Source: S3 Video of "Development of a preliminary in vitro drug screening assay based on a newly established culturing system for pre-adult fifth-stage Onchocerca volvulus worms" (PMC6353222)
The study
The authors culture larvae of the human parasitic nematode Onchocerca volvulus, the cause of river blindness, for months and test candidate drugs on the pre-adult fifth stage (L5). In the assays the worms sit in transwell inserts (3 µm pore membrane) over human endothelial cells (HUVEC) in 24-well plates.

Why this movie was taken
It is one of three example videos for the scale used to score motility by eye: 100%, constant coiling; 75%, slower coiling; 50%, slow and intermittent movement; 25%, very slow movement or twitching; 0%, no movement. Live L5 worms are filmed on an inverted light microscope with no fluorescent marker or stain described. Drug treatment, worm age, frame rate and scale are not given for this movie. The first and last frames show different fields; whether the view is moved or clips are joined is not stated.

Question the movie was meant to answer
How much, if at all, do the individual worms move themselves, as distinct from any shift of the field of view, and which score fits?

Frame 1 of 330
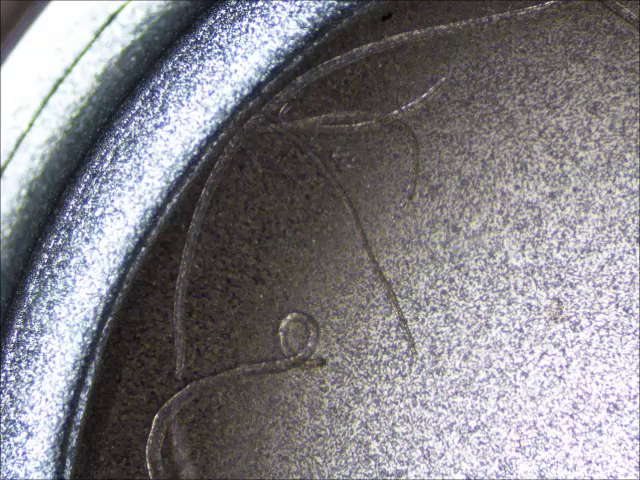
Several pre-adult *O. volvulus* worms lie on the porous floor of a transwell insert, some pressed along its curved wall. Each is a fluid-filled tube under pressure, wrapped in a flexible cuticle and lined with longitudinal muscle. In nematodes generally, acetylcholine excites this muscle and GABA relaxes it. Shortening one side while the other relaxes bends the body, and waves of such bending produce coiling. Human endothelial cells in the well below share the medium and probably supply soluble factors that support the worms; I cannot identify these cells in the speckled background, which is probably mostly membrane texture.

The assay uses movement as a readout of working nerve, muscle and energy supply, so a drug that disrupts any of these could lower the score. It cannot by itself separate paralysis from death.

At this moment most visible bodies are extended in long, shallow arcs, and several cross near the wall. One worm holds a tight loop close to one end, showing that its body can bend sharply there. That loop could be an active contraction or a resting posture. The scarcity of coils hints at low activity, but a single frame cannot give a score. The test is whether bodies change shape relative to the wall and each other, since a moving field would shift everything together.

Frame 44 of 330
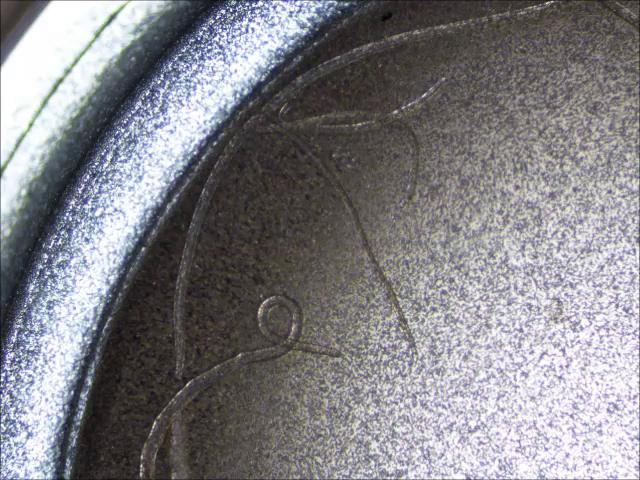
The looped worm is moving itself, which answers the earlier question about its loop: this is a working bend, not just a resting posture. The insert wall and the other bodies stay in place while this worm shifts its loop toward the wall. Its free tip slides out past the crossing point, and the body behind the loop straightens a little and changes its path. The change builds gradually, with no sudden jerk. The loop stays closed and only slightly widens, so the worm probably keeps the muscle on one side contracted while the bend shifts along the body, away from the tip. That would need working motor neurons and muscle, at least near this end.

The other clearly visible worms hold their arcs without measurable bending, so the activity belongs to one animal. They could be quiescent, paralysed or dead. For the looped worm, this slow, small movement fits the low part of the scale so far, but without a frame rate its true speed is unknown.

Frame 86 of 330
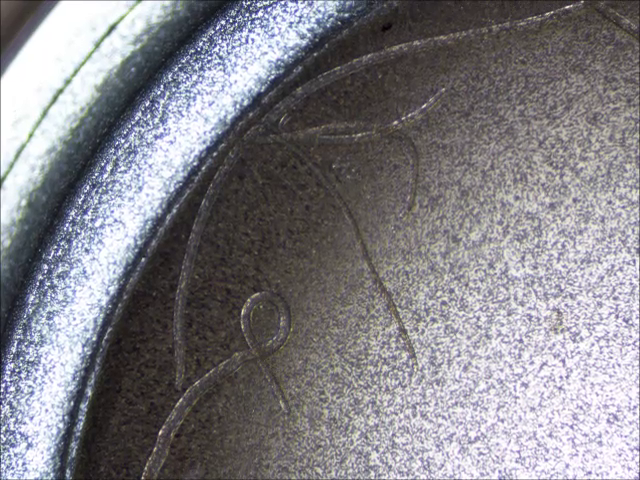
The looped worm keeps working the same bend, now with a larger movement. Relative to the other bodies, its free tip swings through a wide arc of several body widths, slowly at first and then faster. The loop opens, and its crossing point shifts back along the trunk. The view itself drifts slightly, but that moves every body together and cannot turn the tip or reshape the loop. Probably the muscle contraction that holds the loop is spreading away from the tip, while muscle nearer the tip adjusts and re-aims it. Smooth, sustained change like this suggests coordinated control rather than isolated twitches.

A second, out-of-focus body segment, lying beneath this worm's trunk, slides out of view, much farther than the drift explains. It could be the same worm's other end or a neighbour, so my earlier claim that only one animal moves is now uncertain. The other bodies keep their arcs, including one thin hooked end. The looped worm now moves more than the 25% level alone suggests, but in the study's own 50% example several whole bodies straighten and refold, so one bending end places this stretch between 25% and 50%. True speed remains unknown.

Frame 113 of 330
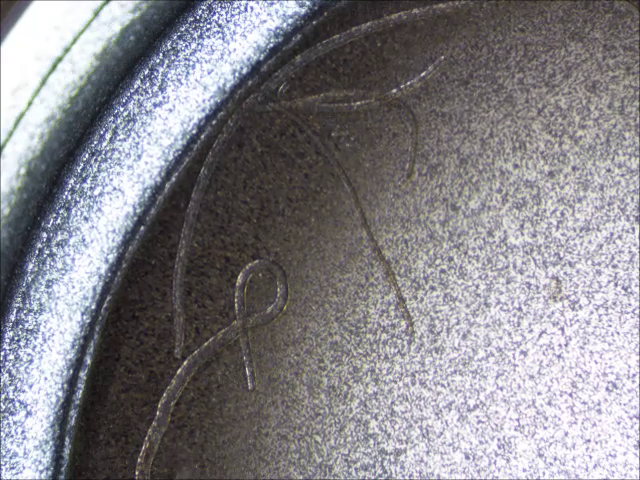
The looped worm keeps bending itself, apparently with no real pause. Measured against the wall and its neighbours, its free end sweeps steadily toward the wall, then slows late in the interval. The loop stays closed but becomes longer and less round, and its crossing point moves farther back along the trunk while the trunk nearer the wall stays almost still. This fits a bend kept up by one-sided muscle contraction and reshaped locally near the tip, rather than a wave running along the whole worm. The free end also looks thicker and sharper, so it may have lifted or rolled into focus.

The other bodies shift almost exactly together as the view drifts, mostly in the later part, so that shift is not locomotion. Two thin ends, including the hooked one, stay with the membrane to within a small fraction of a body width, so they are not bending.

Slow, smooth movement confined to one end of one worm lies between 25% and 50% for that animal. Its neighbours score near 0% over this stretch, without being proven dead.

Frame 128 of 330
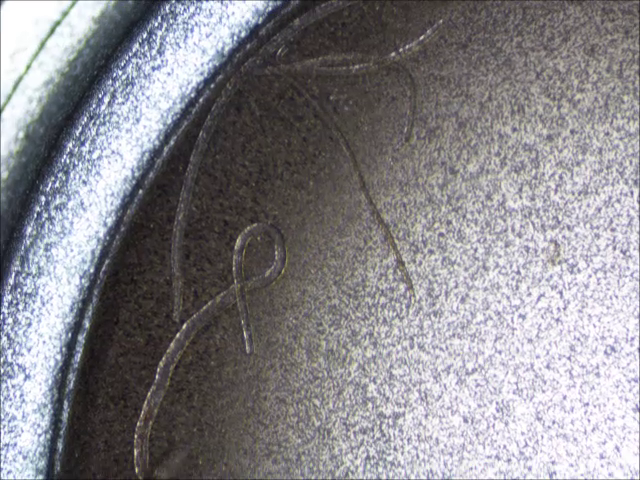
The looped worm has now almost paused: it holds its bend with hardly any reshaping. Its loop and crossing point shift by nearly the same amount as the wall, the neighbouring worms and a speck on the membrane, and its free tip creeps only about a tenth of a body width farther toward the wall. The large displacement therefore comes from the view moving, not from muscle. Following the slowing late in the last interval, this is the first sign of intermittence. By wording alone, slow movement with a pause could be read as 50%, but the study's own 50% example shows whole bodies refolding, so 25% is becoming the better match. The length of the pause in seconds is unknown.

The held loop may reflect sustained contraction along its inner side. In a pressurised nematode, the cuticle tends to straighten the body when muscle relaxes, but friction with the membrane could also hold a passive bend, so posture alone cannot decide this.

The moving view uncovers more of the same trunk along the wall, which is not evidence of crawling. The other worms again show no clear bending and still score near 0%.

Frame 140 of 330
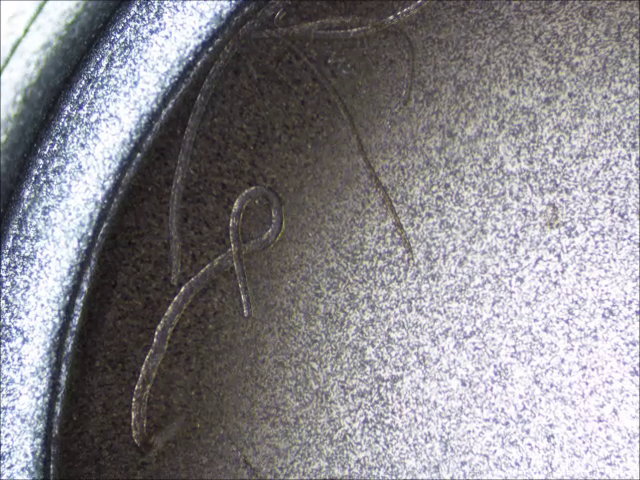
The looped worm is still nearly paused, so its rest now spans two consecutive intervals and intermittent activity becomes a firmer reading. Its loop keeps nearly the same width and its crossing point stays put, and its free tip keeps its distance from the neighbouring worm's end to within a twentieth of a body width. All of these shift together with the wall and the membrane speck, so the view is moving and the worm is not crawling. Probably its motor circuit is between bouts, or at the turning point of one slow movement, with the bend held by low muscle tone or by friction; the frames cannot separate these.

The moving view now shows this worm's trunk reaching a sharp turn or an end, where a blurred segment leads away. That could be the same body lifting out of focus or another worm underneath, perhaps the segment that slid away earlier, but the identity is a guess.

The neighbours keep their arcs, and the hooked end only fades as it nears the edge of the view. They still score near 0% here, against about 25% for the looped worm, which in the study's own 50% example would be outmoved by whole refolding bodies.

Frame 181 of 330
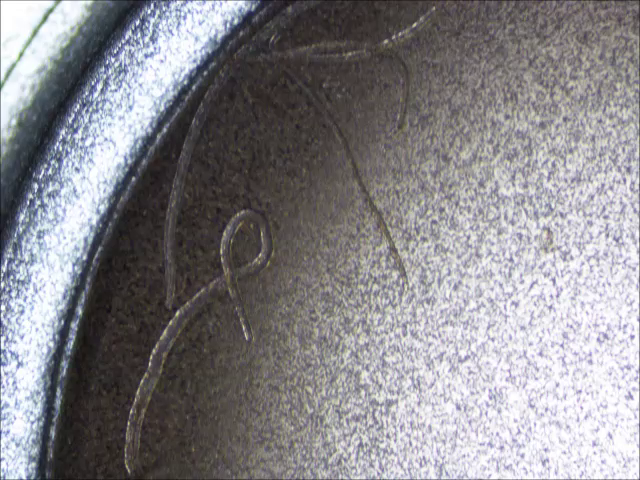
The looped worm has ended its pause and is bending again, slowly and over a small range. As the view pans out and back, this worm's free tip keeps up a slow turn away from the wall, opposite to its earlier sweep, by about a third of a body width, while the loop leans slightly the other way and its crossing point barely moves. The reversal suggests that local muscle near this end is shifting its balance between opposing sides, with no wave travelling down the trunk.

The trunk's far end is also not quite still. Its sharp turn persists until the edge of the view cuts it off, but the blurred segment beside it slides slightly toward the turn and fades while the membrane stays sharp. This is probably part of the same worm drawn back or lifted farther out of focus, though a separate worm beneath remains possible.

Its neighbours hold their arcs, and another thin, bent worm briefly brought into view keeps its shape; these fit 0% here. Very slow movement near one end of one worm fits 25%.

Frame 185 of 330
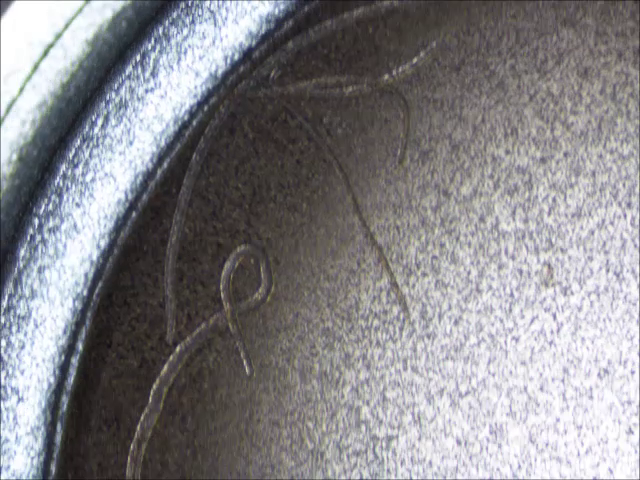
The looped worm is still turning its free tip away from the wall, but so slowly that it is easy to miss. Once the pan is removed using the neighbouring worm beside it, the tip gains less than a tenth of a body width, continuing the direction and pace of the previous bout, while the crossing point stays in place. This is no new pause: the muscle balance near this end is probably still shifting. So small a step would mean little by itself, and only its match with the earlier trend makes it convincing. Movement at this pace fits 25%.

The trunk's far end leaves the view because of the pan, so whether its blurred segment belongs to this worm stays open. The pan also reveals more of a long body curving close to the wall; its appearance is not crawling, and it gives no sign of bending. The other neighbours again hold their arcs, consistent with 0% over this brief interval but no evidence of death.

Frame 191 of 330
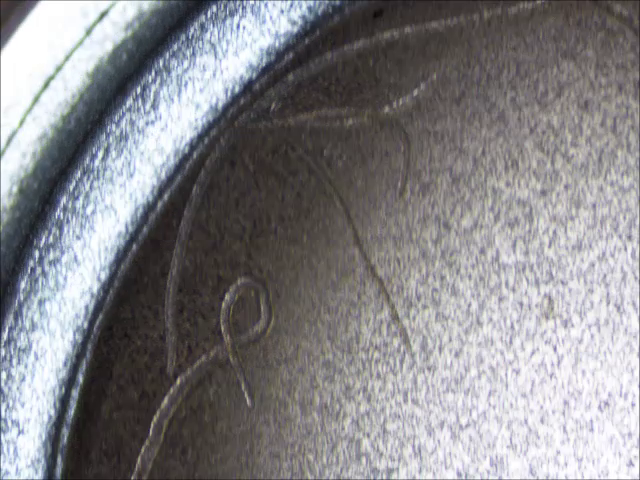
The looped worm continues its slow turn, hidden by a much larger shift of the view. The wall, the neighbouring worms' ends and the membrane speck all move together as the view pans, yet against them this worm's free tip edges farther from the wall by less than a tenth of a body width, and its crossing point stays put. The steady direction suggests one continuous, weak adjustment of muscle tone near this end and not a second pause. It fits very slow movement, 25%. Blur from the pan lies along the worm's tip and not across it, so this sideways turn can still be judged.

The pan uncovers more of the long worm that curves beside the wall, and it keeps a smooth, shallow arc without a coil or kink. Part of another thin body enters at the edge of the view, too briefly to score. The hooked end and the other neighbours hold their shapes, consistent with 0% over this interval, whether they are resting, paralysed or dead.

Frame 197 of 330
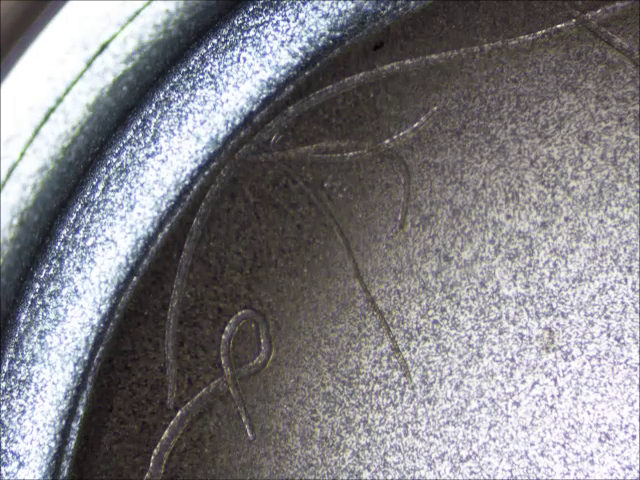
The looped worm hardly moves in this stretch. Its free tip keeps its angle to within the smallest step that can be judged, and its crossing point is fixed, while the loop limb farthest from the wall continues to shift toward the wall by only a tiny fraction of a body width. Nearly all the displacement is shared with the insert wall, the neighbouring worms' ends and the membrane speck, so it comes from the view. The turn of the tip has therefore slowed or briefly stopped; so few frames cannot separate a short rest from the same slow adjustment continuing. Low muscle tone or friction with the membrane could hold the loop. The worm still fits 25%.

The end of the pan sharpens the bodies and shows no twitch. The long worm beside the wall keeps its smooth arc, and it now clearly crosses another thin body whose own motion cannot yet be judged. The hooked end and the other neighbours also hold their shapes, consistent with 0% over this interval, but not proof of death.

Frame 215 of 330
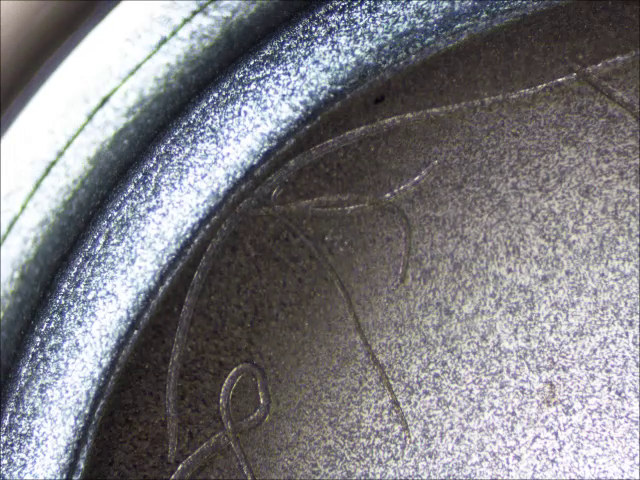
The looped worm keeps making a very small, slow adjustment. Once the pan is subtracted using the insert wall and membrane specks, its crossing point and trunk stay in place, but the free tip turns a little farther from the wall and the whole loop leans toward the wall, each by about a fifth of a body width. The loop limb farthest from the wall becomes straighter, and the bend where it turns back to the crossing point becomes more angular. This continues the earlier slow turn and is probably a local shift of muscle tone around the loop, with no wave along the trunk; passive settling would be less likely to run in one direction at so steady a pace. It is much weaker than the early sweeps and fits 25%.

The large displacement, fastest late in the interval, is shared by everything and is the view moving; it also hides the worm's tip. The hooked thin end, the long worm and the body it crosses keep their shapes, consistent with 0% over this interval.

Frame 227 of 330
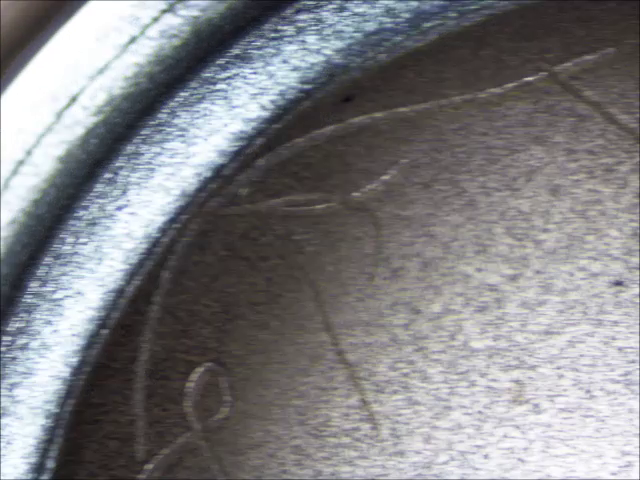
The looped worm is still moving itself, very slowly. For about ten frames the view is sharp and almost still, and during them the loop leans steadily toward the wall by nearly a seventh of a body width, while its crossing point, the insert wall, the neighbouring worms' ends and the membrane specks stay fixed. The lean then seems to continue as a fast pan begins. This is a real, local change of shape with no wave along the trunk, and it extends the weak movement seen before. A slow shift in muscle tone around the loop is the likeliest cause; slow passive settling cannot be fully excluded. Smooth creep of this size is the 25% level, very slow movement, and it would be missed in a quick glance.

The pan now reveals one end of the long worm just beyond the body it crosses; that body and the long worm both keep their paths. The hooked end fades with the blur, so it cannot be judged late in the interval. The other clearly visible neighbours fit 0% here, whether quiescent, paralysed or dead.

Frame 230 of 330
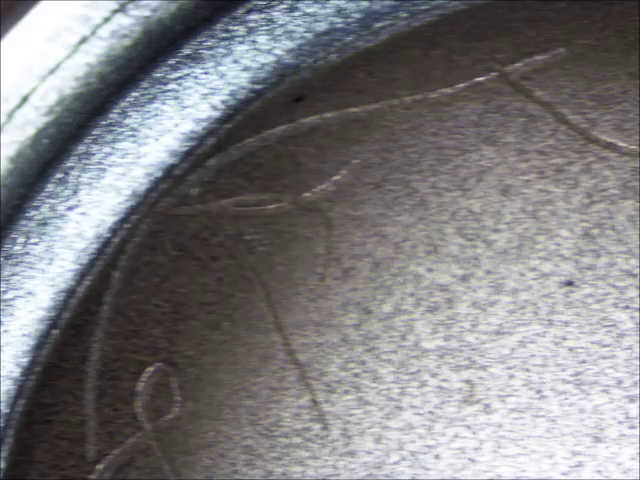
The looped worm probably continues its slow lean toward the wall, though far too little shows over these three frames to see by eye. Only one newly captured picture falls in this interval, because each picture is held for about three frames. In it the loop has gained a further small fraction of a body width relative to the neighbouring worms and the membrane specks, in the same direction as before, while the crossing point stays in place. The fast pan blurs along the direction of the lean, so this step alone is weak evidence; its agreement with the sharp views just before is what supports it. The worm's free tip lies outside the view. Very slow movement, 25%, still fits.

The pan uncovers more of the body that crosses the long worm, showing that it curves gently farther from the wall. The part visible before keeps its path, so this is newly seen posture and not a fresh bend. The hooked end also appears to hold its shape. These neighbours remain consistent with 0% here, whether resting, paralysed or dead.

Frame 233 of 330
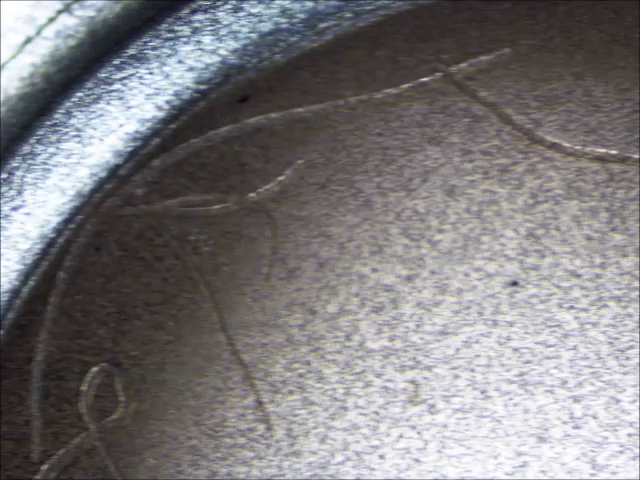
The looped worm's lean toward the wall seems to creep on, again by only a few hundredths of a body width. A single newly captured picture covers these frames; in it the crossing point and visible trunk move with the insert wall, the long worm's end and the membrane specks, while the loop lags slightly toward the wall as in the preceding pictures. The pan accounts for nearly all the displacement, and its blur makes this step uncertain, but several steps in one direction favour a slow, continuing adjustment over rest. Low muscle tone shifting around the loop is the likely cause. The free tip is out of view, and 25% remains the best score for this worm.

The pan uncovers more of the body crossing the long worm, which runs on in a shallow, open curve with no coil. The part seen before keeps its path, so this worm is not crawling into view. The hooked end and the other neighbours also hold their shapes, consistent with 0% here, whether quiescent, paralysed or dead.

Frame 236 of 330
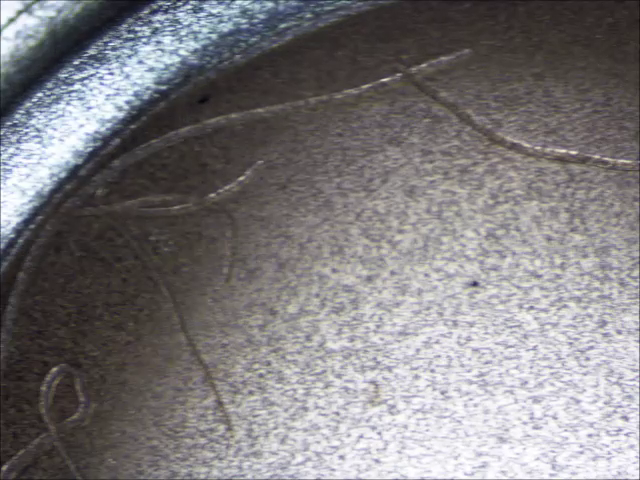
The looped worm shows no bend that can be seen by eye over these three frames, but its loop again lies very slightly closer to the wall than in the last picture. Its crossing point and visible trunk move with the long worm's end and the membrane specks as the view pans. The apparent stillness at the start is only the same picture held for three frames, so it does not show rest. The step is near the limit of what the blurred picture can support, yet it agrees with the direction of the earlier lean, so slow continuing adjustment is likelier than a finished movement. The free tip is out of view. Very slow movement, 25%, still fits.

The pan uncovers a little more of the body crossing the long worm, still in an open curve with no coil. The hooked end and the other neighbours also keep their shapes, consistent with 0% here, whether quiescent, paralysed or dead.

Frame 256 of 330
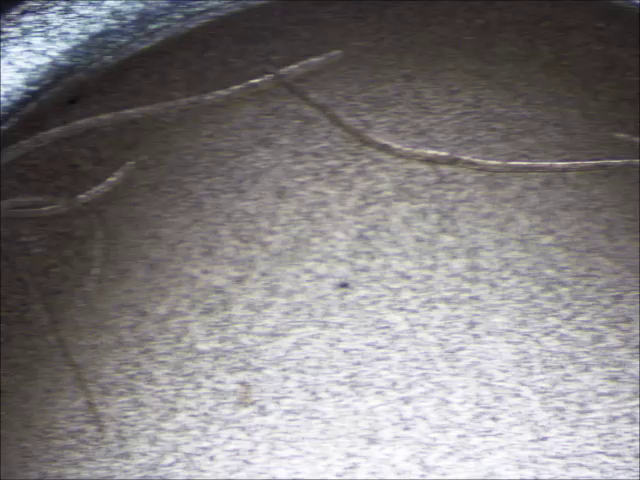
The looped worm is slowing but not fully at rest. For about ten frames the view is sharp and almost still, and beside fixed membrane specks its loop still creeps toward the wall by about a twentieth of a body width, more slowly than before. Sharp pictures before and after the pan confirm that the lean grew in between, so it was a real change of shape and not blur. A fading local shift of muscle tone, or slow settling against the membrane, could produce it. The free tip was out of view, so tip movement there cannot be excluded. The worm then leaves the view; very slow movement, 25%, fits its later behaviour.

The neighbours, including the hooked end and the worm ends gathered by the wall, hold still in the same sharp view, consistent with 0% whether quiescent, paralysed or dead. In the fast pan that follows, they shift equally with the specks. The body crossing the long worm proves to be a long, open curve, and part of another thin body appears beyond it, too briefly to score.

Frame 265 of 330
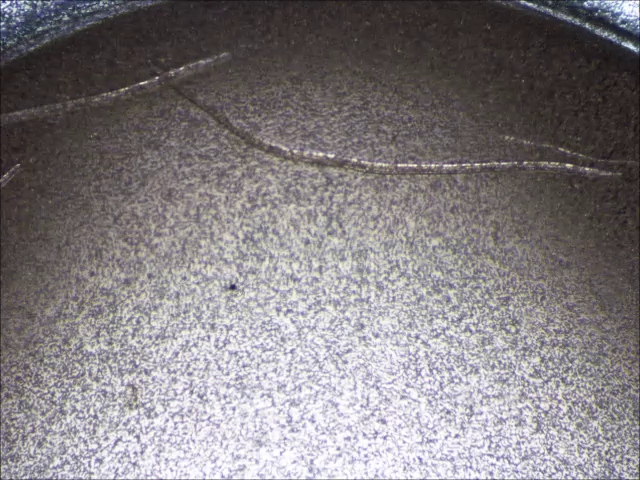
No worm in view visibly bends over these nine frames. The long worm's end, the body crossing it and the thin body beyond all shift almost equally with the membrane specks, so the displacement is the view panning. The pan slows to a near stop at the end, and the sharper outlines show no new bend or twitch.

The crossing worm is now visible along nearly its whole length, from its overlap with the long worm to a tapered far end. It lies in one shallow, open S-shaped curve with no coil. The part seen before keeps its path, so no bending wave is passing along it. Probably its muscle is quiet on both sides, which lets internal pressure and the cuticle keep it extended, though this posture would look the same in a resting, paralysed or dead worm. It fits 0% here, as does the long worm. The thin body beyond holds its angle too, but has been in view only briefly. The looped worm is out of view, so its 25% is untested here.

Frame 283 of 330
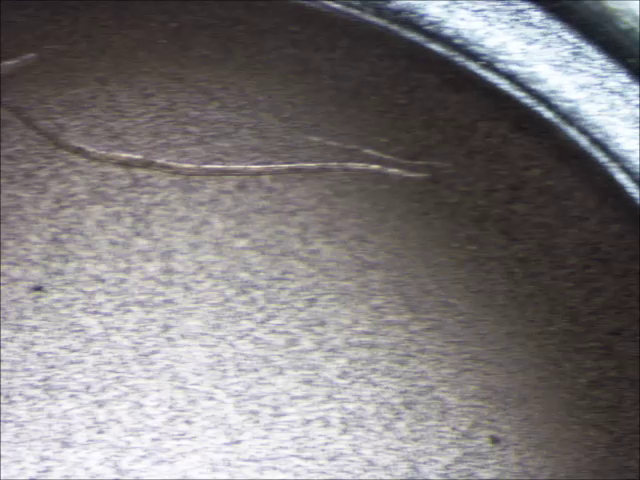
The crossing worm is still at rest, and this is its clearest test so far. For about the first nine frames the view is sharp and almost still, and its shallow S-curve, both overlaps and tapered tip stay fixed beside the membrane specks. The long worm's end holds too. When a fast pan follows, they shift by nearly the same amount as the specks; tiny differences at the blurred tip are too small to count as a twitch. Both fit 0% here, though quiet motor circuits, drug paralysis and death would look alike.

The thin body beyond also stays fixed, so its earlier untested state now reads as no movement. The pan shows it fading out just past the crossing worm's tip, so its visible part is short and faint. It may be a worm partly out of focus or, as a guess, a cuticle shed at the moult, which should not be scored. The looped worm remains out of view, its 25% unchanged.

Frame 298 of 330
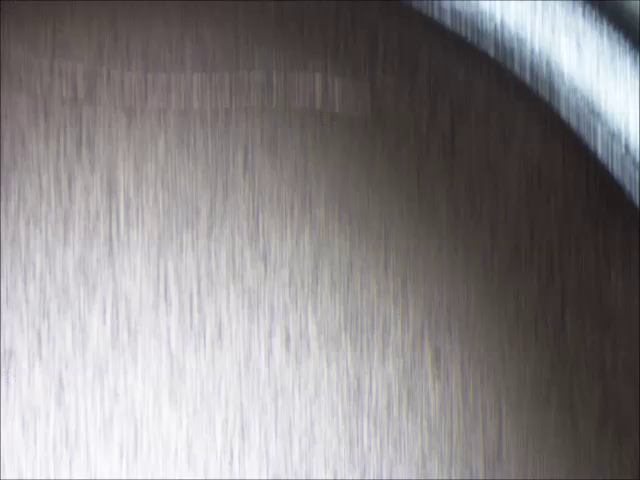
The crossing worm stays at rest through every frame in which it can be judged. As the pan slows to a near stop, its tapered tip shifts by the same amount as the membrane speck, and in the sharp, almost still stretch that follows, the visible part of its shallow curve shows no bend or twitch. This second still view strengthens its 0% score here, and its muscle is probably quiet or evenly relaxed along the visible body. Rest, paralysis and death remain indistinguishable.

The thin body beside its tip also keeps the same spacing and angle. Sharper focus shows it as a fine, faint line ending just past the worm's tip, but still does not settle whether it is a worm or a shed cuticle.

At the end, a very fast pan smears worm and membrane alike, so the streaked band is not thrashing and this moment cannot be scored. The looped worm is still out of view, leaving its 25% untested.

